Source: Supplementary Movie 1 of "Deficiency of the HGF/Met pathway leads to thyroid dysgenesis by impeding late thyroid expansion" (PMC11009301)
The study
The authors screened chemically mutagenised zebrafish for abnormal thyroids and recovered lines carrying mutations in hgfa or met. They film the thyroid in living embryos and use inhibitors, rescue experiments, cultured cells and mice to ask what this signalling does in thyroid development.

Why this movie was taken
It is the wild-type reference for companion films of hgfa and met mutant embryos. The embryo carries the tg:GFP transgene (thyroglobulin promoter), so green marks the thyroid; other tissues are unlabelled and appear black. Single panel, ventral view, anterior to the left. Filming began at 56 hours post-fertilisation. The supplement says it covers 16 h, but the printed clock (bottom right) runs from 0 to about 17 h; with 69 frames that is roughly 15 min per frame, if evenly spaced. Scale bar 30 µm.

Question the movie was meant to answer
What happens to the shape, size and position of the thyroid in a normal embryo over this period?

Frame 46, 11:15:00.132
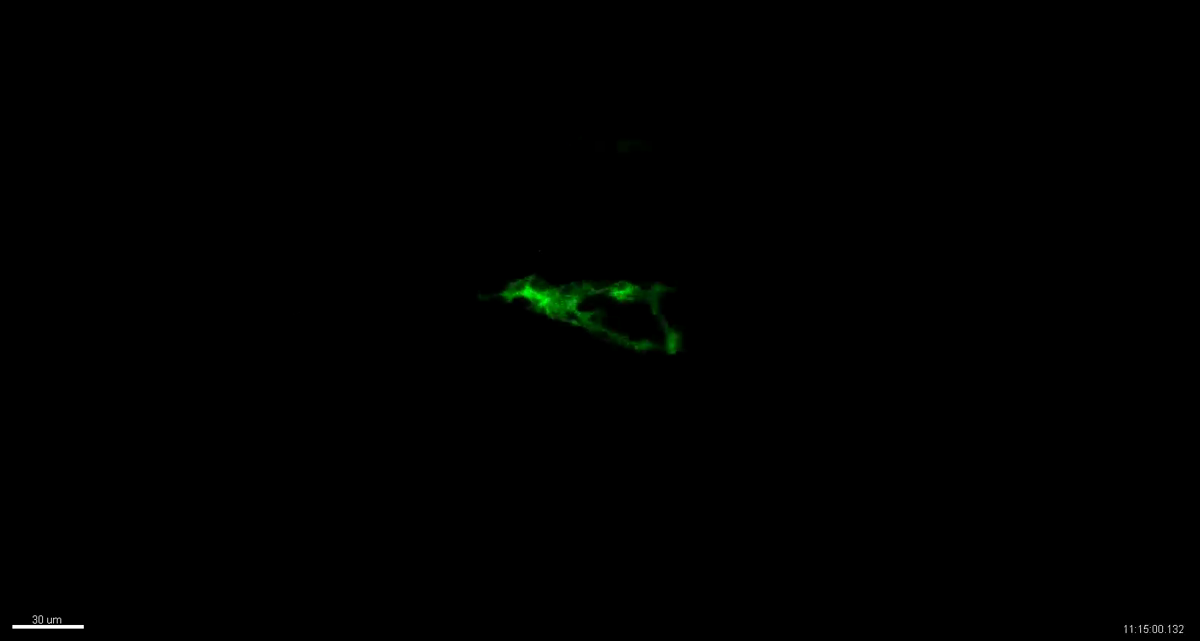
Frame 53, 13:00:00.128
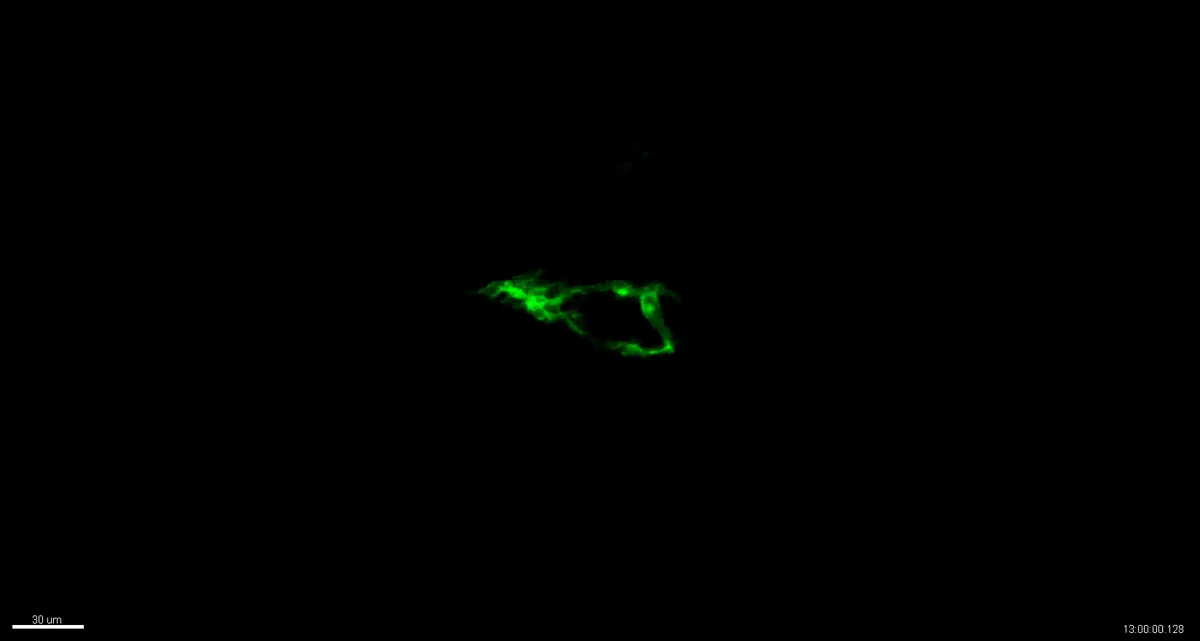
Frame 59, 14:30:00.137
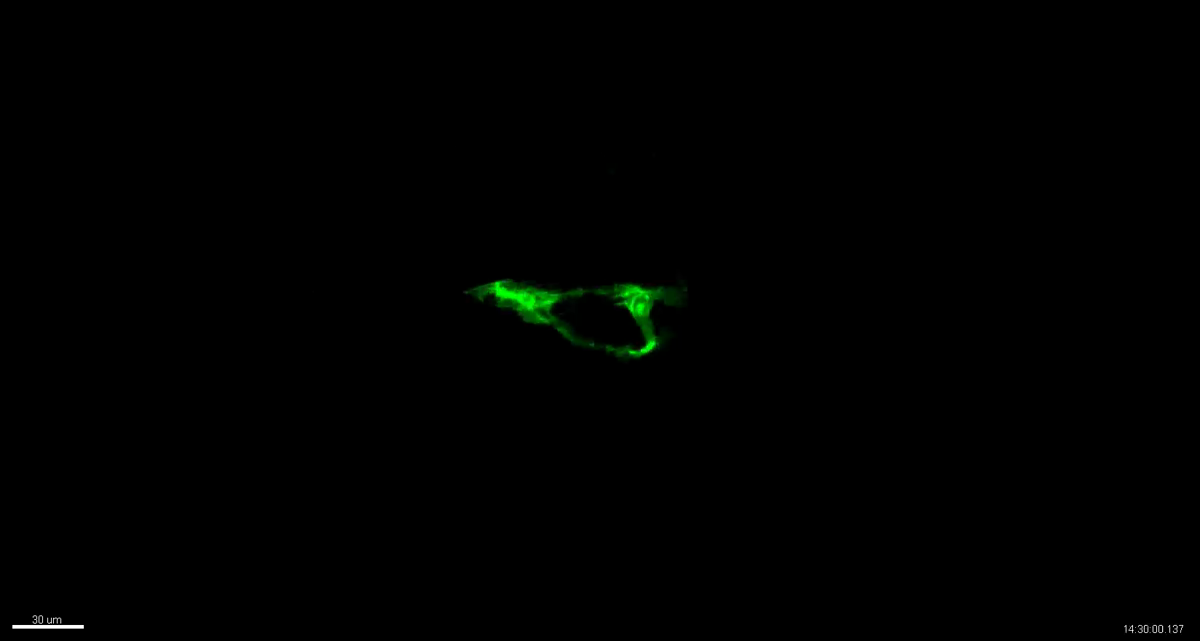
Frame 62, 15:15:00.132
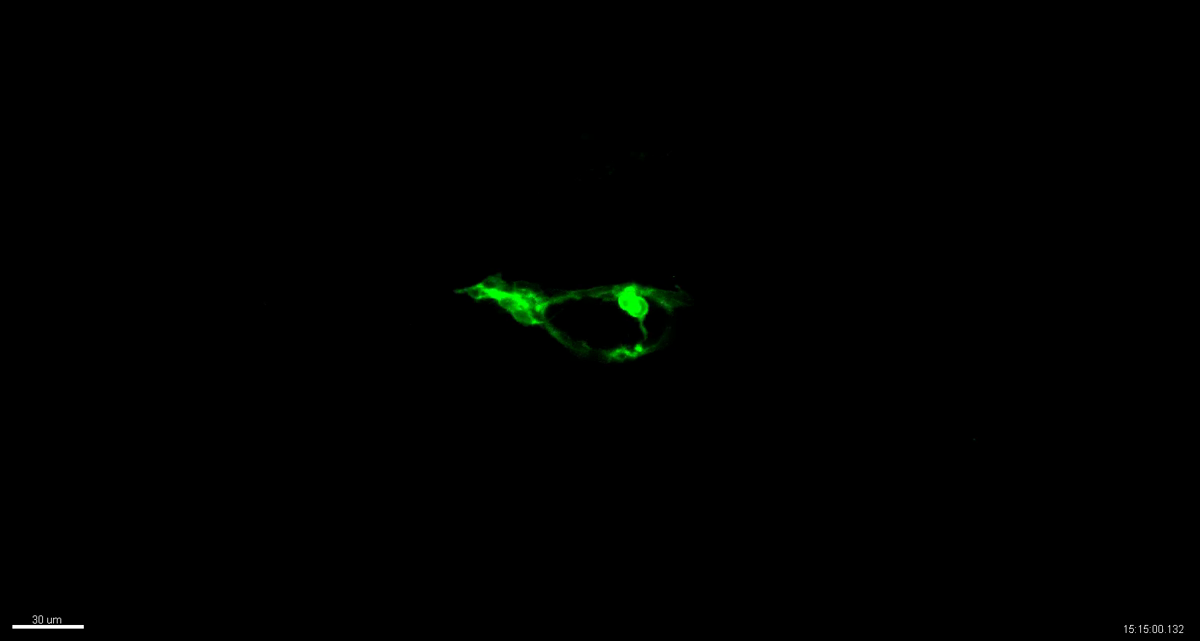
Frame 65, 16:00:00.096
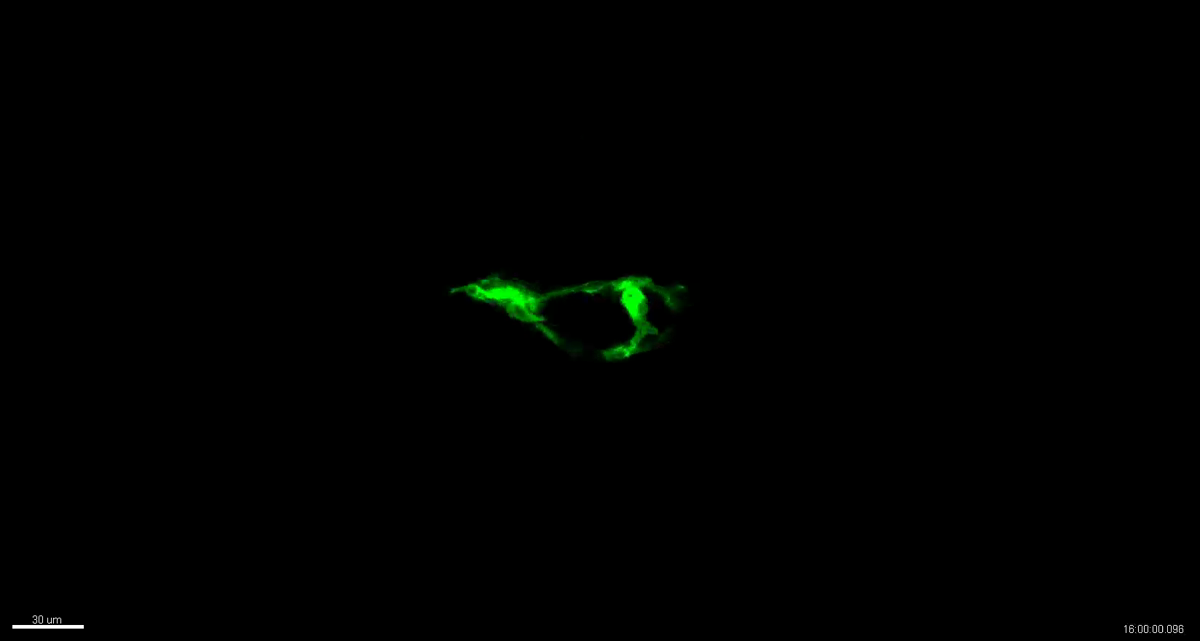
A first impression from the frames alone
After closing, the ring moves forward nearly as a unit while the hindmost extension stays in place. In the close-ups the anterior edge of the gap is nearly still in frames 37-43, then advances steadily by very roughly 20 µm to frame 69. The tip moves a similar distance and the cross-bridge about 15 µm, so the gap keeps much of its length. The faint hind end of the opposite arm hardly moves. The notes treated this as small separate shifts, but together they suggest a second regime: early elongation, then translation of a closed ring. It also constrains the vessel idea, since any vessel branch filling the gap would have to move forward too. Whether the cells migrate or are carried is unknown.

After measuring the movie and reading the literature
Late forward thyroid shift: stretching, possibly carried along
In one filmed fish embryo the front of the looped thyroid keeps moving forward late in the film, but the loop stretches rather than moving as a unit and its motion began hours before it closed; whether the cells migrate or are carried by surrounding tissue cannot be tested in this film, though a thyroid that never spread moved just as far in one of three other films.

The key test, tracking the wild-type thyroid against an independent landmark, cannot be run: nothing else is stably visible. What follows separates what is seen from what is inferred, in one wild-type embryo.

The thyroid opens into a loop: a bright front mass, two arms running back and a cross-bridge. The first reader proposed that after closure, near 11 h, elongation gives way to forward translation of the loop nearly as a unit, with the hindmost extension left behind.

The forward motion is there. From frames 44-47 to 66-69 the front advances 15-21 µm, the gap's front edge 18-27 µm by method and the bridge about 12 µm, while the upper arm's rear end moves 5-7 µm backward. Gap length is roughly kept. But this is a gradient, not a unit: the bridge's upper end stays put and its lower end swings forward, and the lower bridge is remodelled, a thread before an older faint arc at frames 61-62. The gland lengthens throughout, to 79 µm by frames 40-44 and 99 µm at the end.

There is no gland-wide second regime. The bright mass moves forward at about 3 µm/h from about 3 h, with no acceleration at frame 44. Only the gap's front edge changes, near frame 45, when processes that had filled that corner clear.

What moves it is untested. In one of three other films, the met mutant, a compact thyroid that never spreads shifts forward 19-20 µm over the same frames, and a streak ahead of it, joined to it in 2 of 30 frames, covers a similar total distance (65 vs 71 px). Yet their steps are uncorrelated and they disagree earlier. The hgfa gland first drifts backward, then forward by about 6 µm, more than a nearby streak that is a poor landmark. In the inhibitor-treated embryo anterior vessels move about 12 µm forward while heart and thyroid stay. Carriage by tissue or mount therefore occurs in some films and is about an even bet for the wild type. If so, the 'stationary' rear is extending caudally relative to its surroundings, the direction the authors report and a reviewer insisted on.

Elongation, the inverted Y along paired arteries and headward migration are already in print. What is left is a per-part displacement gradient in one embryo, and a caution that directions in the image need not be directions in the embryo.

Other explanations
1. Elongation with forward growth of the front end relative to surroundings, no carriage (about 25%). For: graded rates; anterior processes; wild-type length rises steadily; U0126 thyroid is not carried. Against: met gland moves as far without spreading. Untested in wild type.
2. Pure mount drift plus caudal growth (about 15%). For: whole met gland moves rigidly after an abrupt start at frame 36. Against: streak and gland do not step together. Indistinguishable from tissue carriage in wild type.
3. The first reader's reading, a closed ring actively moving forward in a second regime (about 8%). For: hole length roughly kept; gap edge breaks at frame 45. Against: no break in the bright mass at that time; upper bridge end fixed; bridge remodelled.
4. Codec or brightness artefact for the whole shift (about 2%). Explains jumps of faint ends, not the moving bright ridges in the kymograph.
Vessel corollary (a vessel in the gap must move too): untested, no vessel label in this movie.

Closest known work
PMC8091578 (opened passages, nearest): vessel plus thyroid reporters at fixed times; thyroid lengthens from 48 to 120 hpf at near-constant width, is an inverted Y along paired hypobranchial arteries at 72 hpf, and is described as migrating toward the head and expanding away from the heart. Same: elongation, paired arms, headward displacement. Left as new here: only the per-part displacement gradient and swinging, remodelled bridge in one embryo.
PMC11009301 (source, opened): same movie; caudal elongation; no motion of ring parts measured.
PMC10700497 (opened passages): thyrocytes protrude, migrate over 7-8 h and make new follicles; cell behaviour, no whole-loop shift in the passages read.
PMC8213386 (opened passages): review, posterior migration along the pharynx at 55-120 hpf.
PMC3691169 (abstract only): ventral pharyngeal arch outgrowth; context, no thyroid. The Opitz 2012 paper cited in the peer review was not opened.

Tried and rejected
Wild-type off-gland patches as fiducials: rejected, unstable. hgfa off-gland patches: two of three unregistrable, one at the edge of the recorded area. Hole segmentation: works only in some frames, used as support. Regime change: the piecewise fit always returns some break; it finds an abrupt one at frame 36 in the met mutant (-0.3 to -3.9 µm/h), so it can detect one, but gives frame 11-12 for the wild-type mass. Rigid ring: rejected by graded displacements. Leftmost-pixel measure of vessels in Movie 4: rejected (other tissue included), registration used. My earlier claim that met streak and gland move in step was narrowed after a check: totals agree, steps do not; probability of carriage lowered from 70% to 50%.

